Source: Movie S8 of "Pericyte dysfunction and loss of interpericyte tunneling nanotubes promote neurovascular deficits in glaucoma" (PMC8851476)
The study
The authors raise eye pressure in mice by injecting magnetic microbeads into the anterior chamber (ocular hypertension, OHT), then use two-photon imaging of the retina in living, anaesthetised animals to study pericytes, capillary blood flow and retinal ganglion cells (RGCs).

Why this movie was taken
To record one RGC and the capillary serving it together, during light stimulation (single 6 ms white flash; its time in the movie is not stated). The mouse is OHT, Cacna1c +/+ (wild-type littermate). Green: AAV-GCaMP6f in the RGC soma, brighter when calcium rises. Red: Texas red-dextran in blood plasma; red blood cells (RBCs) exclude it and appear as dark gaps. One panel, labelled "Normal RBC flux" at the start and "Low RBC flux" at the end: same neuron and vessel, before and after vessel constriction. The arrowhead marks a trapped RBC. Clock in seconds; whether it restarts between parts is unsure. RGCs were scanned at 12 Hz according to the methods. Scale bar 5 µm.

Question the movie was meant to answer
How does the RGC's calcium signal after light behave under each of the two blood flow conditions?

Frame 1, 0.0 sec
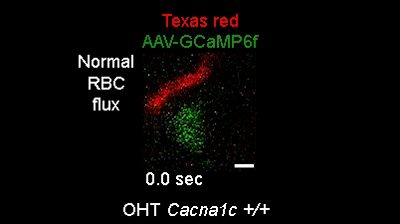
A retinal ganglion cell (RGC) sits a few micrometres from the capillary that supplies it, close enough for oxygen and glucose to diffuse across almost at once. Light signals reach RGCs through photoreceptors and bipolar cells; when an RGC depolarises and spikes, calcium enters through voltage-gated channels and GCaMP6f brightens. Pumping ions and calcium back out costs ATP, so each response depends on blood supply. Capillary pericytes help set that supply by adjusting vessel diameter, and their contraction depends on calcium, partly through the L-type channel encoded by Cacna1c, intact in this mouse. The experiment asks whether the same neuron still answers a flash once its capillary narrows and red cells stop passing.

For now the capillary appears open: dextran-filled plasma runs along the whole visible segment, about 3 µm wide, with no clear dark gap where a red cell has lodged. Its slight unevenness could be passing cells or noise; in one frame, fast-moving cells would blur, so flux itself is taken from the label. The RGC soma shows dim, grainy GCaMP6f fluorescence, probably resting calcium before a response, though the flash time is unknown. "Normal" here means flow in an eye already under raised pressure, not a healthy control.

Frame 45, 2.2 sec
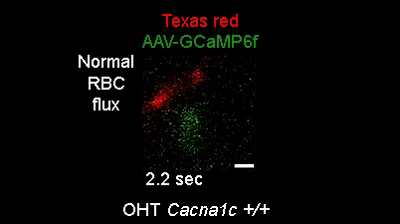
Red cells are probably still moving through the capillary, so the neuron keeps its oxygen supply while it waits near rest. The dextran-filled plasma in the middle of the segment thins and refills almost from scan to scan: it is nearly lost just after the start, full again by 0.2 s and at 0.8 s, faint at 1.0 to 1.2 s, full at 1.4 and 1.8 s, and fading once more at 2.2 s. A lodged red cell would leave a fixed gap, and pericyte constriction would not be expected to relax and return within tenths of a second. Changing numbers of red cells displacing plasma fit better, and strengthen the earlier suggestion that the unevenness was passing cells. Single cells cannot be followed here because they can cross this short segment between scans, and slight focus drift may contribute.

The RGC shows no calcium transient: GCaMP6f flickers around its starting level and is a little dimmer at 2.2 s, when the plasma also looks weaker. Either the flash has not yet come, or the cell has not responded measurably.

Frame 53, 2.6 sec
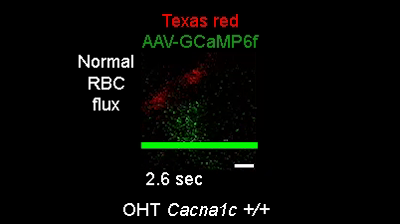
The retina has just received its flash, and the signal is probably still in the photoreceptors. The bright band across the 2.6 s frame is almost certainly the flash itself reaching the GCaMP6f detector: it spans about one-twentieth of the scan, roughly 5 ms at 12 Hz, close to the stated 6 ms. It is not calcium, since it crosses far beyond the soma. The flash therefore had not come by 2.2 s, so the quiet RGC seen so far is a pre-stimulus baseline, and GCaMP6f is still at that level. That is expected: photoreceptors must cut their glutamate release and bipolar cells relay the change before the RGC spikes, typically taking tens of milliseconds, and GCaMP6f adds its own delay.

Plasma breaks into patches whose gaps shift and change length, widest at 2.4 s and partly refilled by 2.6 s. This supports red cells still passing, so the response should begin with supply intact.

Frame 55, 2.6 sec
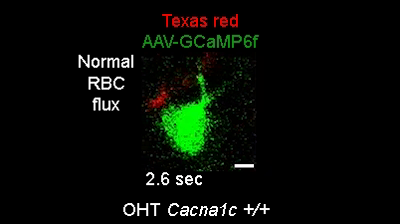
The RGC has answered the flash: calcium has surged through its soma and into an attached process. Both frames read 2.6 s, so the rise took roughly 0.1 s or less, about one scan at 12 Hz. That fits a signal relayed through photoreceptors and bipolar cells, followed by a burst of spikes opening voltage-gated calcium channels. Unlike the flash band, this GCaMP6f signal follows the cell's outline, so it is not stray light.

The process, a dendrite or the axon, rises from the soma toward the capillary, with a fainter branch beside it. It was probably there all along, too dim to see at resting calcium. Whether calcium rose first in the process or the soma cannot be resolved, and the central soma looks saturated, hiding the true peak.

Plasma has faded in mid-segment but persists to one side, consistent with red cells still passing. The change is too quick to count as flow responding to the neuron. Next comes calcium clearance, which costs ATP.

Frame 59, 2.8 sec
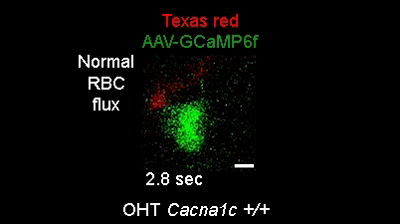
The RGC is already bringing its calcium back down, so the flash probably drove a short burst of spikes rather than sustained firing. GCaMP6f falls over about two scans, roughly 0.2 s: the saturated core breaks up, the soma's flank dims, and the process nearly disappears. Once the voltage-gated channels close, neurons generally clear calcium with ATP-driven pumps in the plasma membrane and endoplasmic reticulum, plus sodium–calcium exchange, whose gradient the Na⁺/K⁺-ATPase maintains. GCaMP6f itself releases calcium over a similar time, so true clearance may be faster than it looks.

The process fades before the soma, as expected where much membrane surrounds little cytoplasm, though it also started dimmer and slight focus drift could exaggerate its loss. The soma remains well above its pre-flash level, so recovery is incomplete.

Plasma patches have shifted again and partly refilled mid-segment, consistent with red cells still passing while the neuron restores its gradients. No lasting diameter change is evident.

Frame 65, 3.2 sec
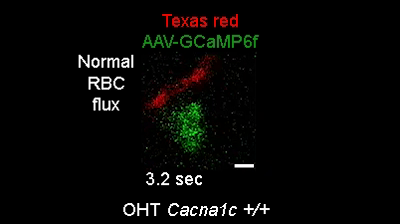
The RGC keeps clearing calcium with no sign of a second burst, so its answer to the flash looks like a single transient. GCaMP6f falls scan by scan through the soma: the saturated core is gone by 3.0 s, the process is no longer distinguishable from noise, and by 3.2 s the soma is grainy again and approaching its dim pre-flash look. With saturation gone, the dimming now tracks the reporter more directly. Most of the recovery has taken about half a second since the peak, in line with GCaMP6f decay after a brief burst in other neurons. This suggests that the pumps and exchangers are working normally, though the reporter's own kinetics set part of the pace.

The capillary still seems to be carrying red cells: plasma parts into two patches at 3.0 s, then a thin thread rejoins them by 3.2 s. A gap that closes this quickly argues against a lodged cell; the thread may be plasma slipping around a passing one. No sustained dilation follows the response, but functional hyperaemia usually takes longer to develop.

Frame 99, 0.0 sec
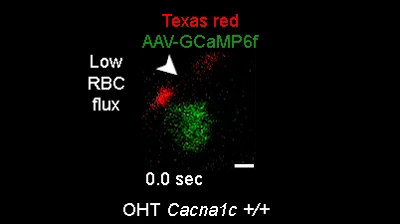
The RGC finished its first response, and the movie then rejoins the same neuron with its capillary blocked. GCaMP6f was still slightly raised at 3.4 s, reached its pre-flash level by about 3.6 s and stayed there to 4.2 s, so calcium was cleared about a second after the flash. Plasma gaps kept shifting and refilling, consistent with continuing flow, although the middle of the segment carried less plasma on average than in the first 2 s. That weakening began before the flash, so it was not caused by the response.

The clock restarts for the low-flux recording; the constriction itself happened off camera. Plasma now stops on both sides of a gap roughly 8 µm long at the arrowhead, about the length of one mouse red cell squeezed into a capillary. A narrowed lumen, probably from pericyte contraction, could have caught it, but one frame cannot show that it is stationary.

The soma starts about twice as bright as it ended the first part. Resting calcium may be higher because ATP-dependent clearance is failing or the cell is firing spontaneously, but noise around the cell is weaker than before, so changed settings could also explain it. Its apparent extra breadth is no evidence of swelling: it stays within the outline seen at the earlier calcium peak, and a brighter cell simply shows more of its dim flank.

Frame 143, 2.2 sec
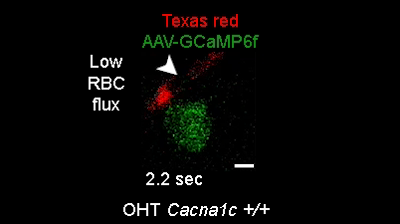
The capillary now behaves as blocked: the gap at the arrowhead persists in every scan over 2.2 s, whereas gaps under normal flux shifted and refilled within a fraction of a second. This supports one trapped red cell, held where the lumen has probably narrowed; on either side the plasma column is still about 3 µm wide, so any narrowing is local. Plasma on one side stays as a compact pool beside the RGC, as expected if flow there has nearly stopped. On the other side it brightens at 0.2 s, fades at 0.6 s and partly returns, so the gap's far edge varies by a few micrometres; red cells jostling against the block or slight focus drift could do this. Some plasma may still seep past. Plasma carries little oxygen, so the RGC must rely more on neighbouring vessels.

No flash band is visible, so this is a baseline. The RGC's GCaMP6f swells by about a third around 1.8 s and settles again by 2.0 to 2.2 s, a small rise that could be spontaneous firing, since the plasma pool did not brighten with it. The level does not steadily fall, which argues against the tail of an earlier response but does not establish raised resting calcium.

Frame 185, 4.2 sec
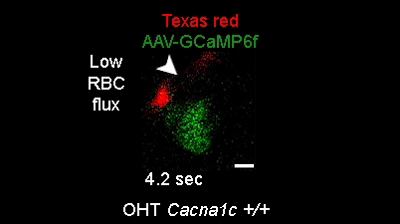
The RGC remains at its pre-flash baseline while its capillary stays blocked. Its GCaMP6f signal only flickers from 2.2 to 4.2 s, with no trend, and no process lights up. No flash band crosses any scan in this interval, so the retina has not yet been stimulated: the flash is not locked to the 2.6 s at which it came under normal flux, and the cell's silence says nothing yet about whether it can respond.

What the quiet stretch does show is that several seconds of obstruction do not by themselves drive calcium upward. Too little oxygen could in principle lower ATP, weaken ion gradients and let calcium creep up, but the soma's steady glow gives no sign of calcium overload within these seconds. Oxygen from neighbouring vessels probably helps.

The red-cell gap persists at the arrowhead beside a compact plasma pool, supporting continued obstruction. Plasma beyond it flickers from scan to scan and faintly approaches the gap at 4.2 s, perhaps as red cells shift upstream, or through seepage or focus movement, but flow has not clearly resumed.

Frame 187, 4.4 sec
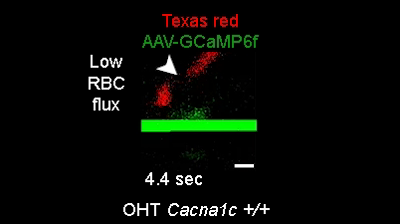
The flash reaches the retina only now, with the capillary still blocked, so the RGC's real test is just beginning. A bright band again crosses the scan well beyond the soma, lasting about a tenth of it, roughly 8 ms at 12 Hz and near the stated 6 ms. The quiet seconds before it were therefore a true pre-stimulus baseline, longer than the one recorded under normal flux.

The part of the soma scanned before the band shows GCaMP6f no brighter than at 4.2 s, as expected before light signals have passed through photoreceptors and bipolar cells. The near-darkness just after it is probably the detector recovering from overload, not calcium leaving the cell.

Plasma has refilled the far side of the vessel up to the arrowhead, yet a gap of about 6 µm remains between it and the pool beside the RGC. That frames the trapped red cell more clearly, so the neuron must answer with this supply still obstructed.

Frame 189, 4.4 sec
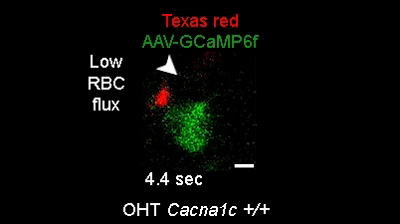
The RGC's answer to the flash is much weaker so far with its capillary blocked. About one scan after the flash, GCaMP6f looks somewhat brighter in the part of the soma that was visible just before it, but this is at most a modest rise above a flickering baseline. Under normal flux, calcium had saturated the central soma and lit the process about this soon after the flash; here the soma stays grainy and no process stands out. Fewer spikes would admit less calcium, probably because low oxygen limits ATP and weakens ion gradients, or because bipolar-cell drive has fallen. A delayed peak remains possible, and a shifted focal plane could hide the process.

Plasma on the far side of the arrowhead has almost vanished, perhaps displaced by red cells pressing against the block or lost to focus drift. The compact pool beside the RGC remains bright and the gap stays open, so the obstruction has not cleared.

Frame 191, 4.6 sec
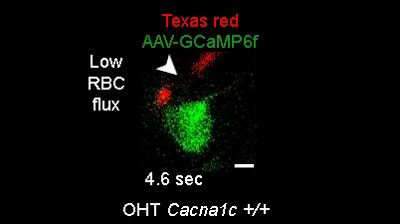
The RGC does answer the flash with its capillary blocked, but its calcium rises less and peaks later. Between 4.4 and 4.6 s GCaMP6f climbs through the soma to about two and a half times its pre-flash level, nearly saturating the part where a thin process leaves it. Under normal flux the soma rose more than sevenfold, with its core saturated, about one scan after the flash; here the smaller rise takes about two.

The process now lit corresponds to the fainter branch of the first response. The thicker one that rose toward the capillary stays dark, either because little calcium enters it or because it lies outside the present focal plane.

The cell can therefore still receive light signals and probably spike. Low oxygen may weaken bipolar-cell drive, limit firing, or reduce calcium entry directly: in cultured RGCs, acute hypoxia inhibits high-voltage-activated calcium currents in most cells (PMC10351036). Plasma has also reappeared beyond the arrowhead, so a focus shift could add to the brightening, though it would not easily explain its timing after the flash. The gap of roughly 7–8 µm persists, so the red cell still appears trapped.

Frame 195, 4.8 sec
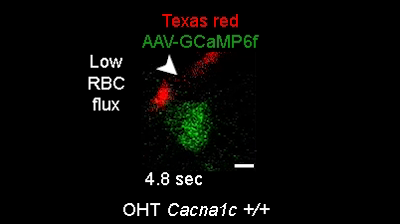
The RGC is already lowering its calcium, so the first component of its blocked-capillary response is small and short. GCaMP6f drops sharply within one scan, when the thin branch disappears, and further by 4.8 s, leaving the soma grainy and only slightly above its pre-flash level. That takes about 0.2 s from the brightest scan, against roughly half a second under normal flux. The quicker return probably reflects a smaller calcium load from fewer spikes rather than faster pumping, and it approaches the limit set by GCaMP6f itself, whose half-decay in vitro works out at roughly 70 ms at body temperature (PMC5138832).

The cell can evidently still extrude a small calcium load, so the weakness of this first component lies more likely in synaptic drive, spiking or calcium entry than in clearance. Whether a larger load could be handled as well is untested. The plasma pool beside the RGC is as bright as it was just before the flash, so loss of focus is an unlikely cause of the fall.

Plasma beyond the arrowhead fades and returns, and a few faint specks enter the gap, perhaps seepage past the trapped red cell, but the gap persists.

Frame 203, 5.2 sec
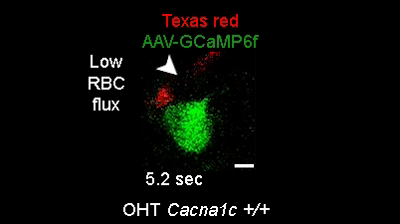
The RGC's calcium rises a second time instead of settling back to rest. GCaMP6f climbs through the soma over about 0.4 s, more than doubling and nearly saturating its centre by 5.2 s, and the thin branch faintly re-emerges. It now exceeds the small early peak at 4.6 s. At a similar delay after the flash under normal flux, calcium was nearly back to baseline.

A delayed or repeated burst could do this, probably through slow bipolar-cell drive or weakened inhibition, as could poor extrusion while ATP is short; spontaneous firing that happens to follow the flash is also possible. The slow climb looks less like the single synchronised burst seen before. Focus movement is a poor explanation: the plasma pool beside the RGC dims only in the last scan, well after the soma began to brighten, and the cell keeps its position and outline.

The gap at the arrowhead persists, so the red cell still appears trapped.

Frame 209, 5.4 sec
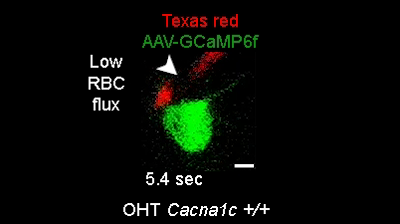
The RGC's calcium is still climbing about a second after the flash, so its late rise is now the dominant part of the blocked-capillary response. GCaMP6f strengthens until the core of the soma is saturated by 5.4 s, and a thin branch can be traced roughly 10 µm from the cell, while the thicker process that lit under normal flux stays dark. Under normal flux, calcium peaked within about 0.1 s and was nearly back to baseline by now.

The response is slower and longer, and probably also smaller relative to rest. On the soma's flank, which is not saturated in either part, GCaMP6f reaches about six times its own pre-flash level here, against more than ten times under normal flux. The absolute brightness is similar, so that comparison rests on the higher starting level and could be altered by changed settings.

Continued or repeated spiking probably admits calcium faster than the cell extrudes it, perhaps because low ATP slows the pumps or the ion gradients recover poorly; spontaneous firing is also possible. A focus shift explains little, since the soma brightens steadily while plasma beyond the arrowhead weakens and then returns.

The gap persists between the plasma segments, so the red cell still appears trapped.

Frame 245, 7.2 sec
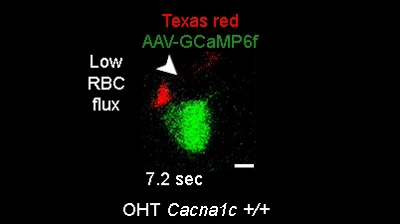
The RGC has passed its peak and is lowering its calcium, but far more slowly than it did under normal flux. GCaMP6f is highest at about 5.6 to 5.8 s, some 1.3 s after the flash, and then declines gradually: the saturated core shrinks scan by scan, the flank nearest the capillary fades by about a third, and by 7.2 s the thin branch is a faint stub near the soma. That is almost 3 s after the flash, and calcium is still well above its pre-flash level, whereas the first response had settled within about a second. GCaMP6f usually releases calcium within a few hundred milliseconds, so the reporter alone cannot explain this slow decline.

The cell is probably still firing at a falling rate, or its pumps and exchangers are short of ATP; calcium imaging cannot separate these. The fall shows that extrusion now slightly exceeds entry, so this is not runaway overload. Saturation flattens the top of the response but does not hide the decline, because the unsaturated flank fades too.

Plasma beyond the arrowhead comes and goes without bridging the gap, and the pool beside the RGC stays put, so the red cell still appears trapped throughout.

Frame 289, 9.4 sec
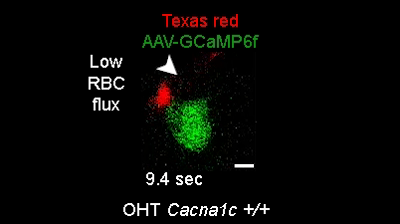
The RGC still holds its calcium high almost 5 s after the flash, and its recovery is uneven rather than a steady return to rest. GCaMP6f continues its slow decline to 8.0 s, climbs again within about 0.2 s to roughly three-quarters of its peak brightness, holds there to about 9.0 s with the core near saturation, then drops by 9.4 s to its lowest level of this interval, with the thin branch lost.

The cell has probably fired a further bout that readmitted calcium while extrusion, possibly short of ATP, lagged behind. Focus movement does not account for it: the plasma pool beside the RGC dims and splits in one scan at 8.4 s, but the soma had already brightened and did not change with it. That split may be a red cell shifting within the pool. The 9.4 s drop could be real clearance, but the similar dip at 8.0 s reversed, so it does not yet show recovery.

Plasma beyond the arrowhead reappears at 8.0 and 8.6 s, then fades without bridging the gap, so the red cell still appears trapped.

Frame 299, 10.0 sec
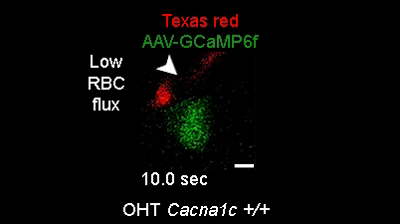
The RGC is finally bringing its calcium down in earnest and reaches its pre-flash level about 5.6 s after the flash, compared with roughly 1 s under normal flux. GCaMP6f falls progressively from 9.4 to 10.0 s: the near-saturated core turns grainy and the flank beside the capillary almost fades out. Unlike the earlier dip at 8.0 s, this one has not reversed, so the drop at 9.4 s was the start of real clearance.

The final fall has a time constant of about 0.5 s, against about 0.3 s under normal flux. The pumps and exchangers therefore still work, somewhat more slowly or against firing that tapers off. Because this fall is so much quicker than the seconds of raised calcium before it, continued firing and calcium entry are a better explanation of that long phase than failed extrusion alone.

Focus drift explains little here, because plasma beyond the arrowhead strengthens while the soma dims, though the pool beside the RGC weakens slightly at 10.0 s. The gap remains, so calcium is recovering without visible release of the trapped red cell.

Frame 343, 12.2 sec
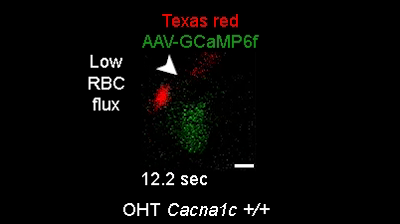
The RGC's calcium signal does not stop at its pre-flash level but settles below it. GCaMP6f loses its remaining bright core between 10.2 and 11.0 s, then flickers at a low, grainy level about a third dimmer than before the flash, lowest near 12.0 s, with no branch visible and no new surge. Under normal flux the signal came back to its starting level without this undershoot. The cell may have been firing a little before the flash and fallen silent after its long burst; loss of reporter brightness during prolonged imaging is another possibility. Focus drift is an unlikely cause, because the plasma pool beside the soma is often as bright as before.

The blocked capillary therefore did not abolish the cell's light response or its ability to extrude calcium; it accompanied a slower, longer response. Repeated firing that eventually stopped, perhaps with extrusion slowed by limited ATP, would fit, but one cell and one trial cannot prove that blood flow was the cause.

Plasma beyond the arrowhead swells and fades without bridging the gap, so the red cell still appears trapped. The RGC has recovered without visible reperfusion, probably sustained by neighbouring vessels or residual oxygen.

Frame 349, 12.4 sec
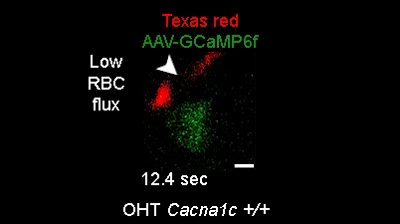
The RGC stays at rest, about 8 s after the flash, with its capillary still blocked. Its GCaMP6f signal rises slightly from its recent minimum but remains below the pre-flash level, with no branch and no new surge, so the recovery is holding and the bout of calcium entry seems to be over.

The trapped red cell has not moved: the gap at the arrowhead persists between the two plasma segments. The pool beside the RGC dims briefly and then recovers as plasma beyond the gap also brightens. Through most of the blocked recording the two sides fluctuate independently, as expected if the red cell separates them, so this one shared change could be chance or a slight focus movement; a few faint specks in the gap could be plasma seeping past.

Resting calcium this low after seconds of obstruction argues against lasting calcium overload on this timescale. It does not show that the cell is unharmed, since a second flash would be needed to test whether it can respond normally again.

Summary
A retinal ganglion cell (RGC) receives light signals from photoreceptors through bipolar cells. Spiking admits calcium, and restoring calcium and ion gradients costs ATP that depends on capillary oxygen. Pericytes influence this supply by adjusting vessel diameter, but they are not visible here.

In the first part, plasma gaps shifted and refilled within fractions of a second, consistent with red cells passing. The flash came at 2.6 s; RGC calcium surged within about one scan, lighting the soma and a process toward the capillary, and was back at baseline by about 3.6 s.

In the second part, the clock restarted and a gap of roughly 8 µm, its far edge varying, persisted at the arrowhead in every scan from 0.0 to 12.4 s, consistent with a trapped red cell. The flash came at 4.4 s. RGC calcium rose modestly by 4.6 s, dipped at 4.8 s, then climbed until the soma's core saturated at 5.4 s. It peaked at about 5.7 s, declined slowly to 8.0 s, rose again to about 9.0 s, reached its pre-flash level at about 10.0 s and settled below it. The gap never visibly cleared.

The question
With normal flux, the RGC gave one rapid, brief calcium transient, over about 1 s after the flash. With low flux, it still responded, but the early rise was small, calcium built up over about a second, stayed high for several seconds and needed about 5.6 s to return to its pre-flash level. The clearest evidence is 3.2 s against 5.4 s: roughly 0.6 s and 1.0 s after their flashes, calcium was falling in the first case and saturating the core in the second.

Relative to its own baseline, the low-flux response was also smaller: about six times the pre-flash level on the unsaturated flank of the soma, against more than ten times under normal flux. The delayed decay is secure for this cell. The lower amplitude is less so, because the baseline is about twice as bright in the second part and settings may have changed. One trial per condition cannot establish that low flow caused either change. In mouse cortex, capillary stalls do rapidly lower oxygen inside the capillary and probably in nearby tissue (PMC12340613), so the link is plausible.

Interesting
1. The blocked-capillary response came in bouts: a small early rise, a large late one, and a further rise at 8.2 s. The soma kept its position, and its changes did not follow the plasma signal, so focus is unlikely to explain them. Delayed bipolar-cell drive, lost inhibition or spontaneous firing could; a small rise at 1.8 s, before the flash, favours some spontaneous activity. Repeated flashes with simultaneous spike recording would test it.

2. Calcium returned to baseline without visible reperfusion, with a final time constant of about 0.5 s against 0.3 s under normal flux, and then undershot its pre-flash level by about a third. Prolonged calcium entry may therefore matter more than failed pumping, with the undershoot reflecting silence after the burst or loss of reporter brightness. The recovery is clear; the mechanism is a guess. Voltage and ATP sensors, oxygen imaging and a second flash would help separate these possibilities.

3. The thick process that lit toward the capillary under normal flux never lit with the capillary blocked, although a thinner branch did in both parts. Calcium may have failed to enter it, but my confidence is low because a slightly different focal plane could hide it. The soma covers almost the same area at both peaks, so there is no evidence of swelling. Volume stacks with a structural label, before and after constriction, would decide.

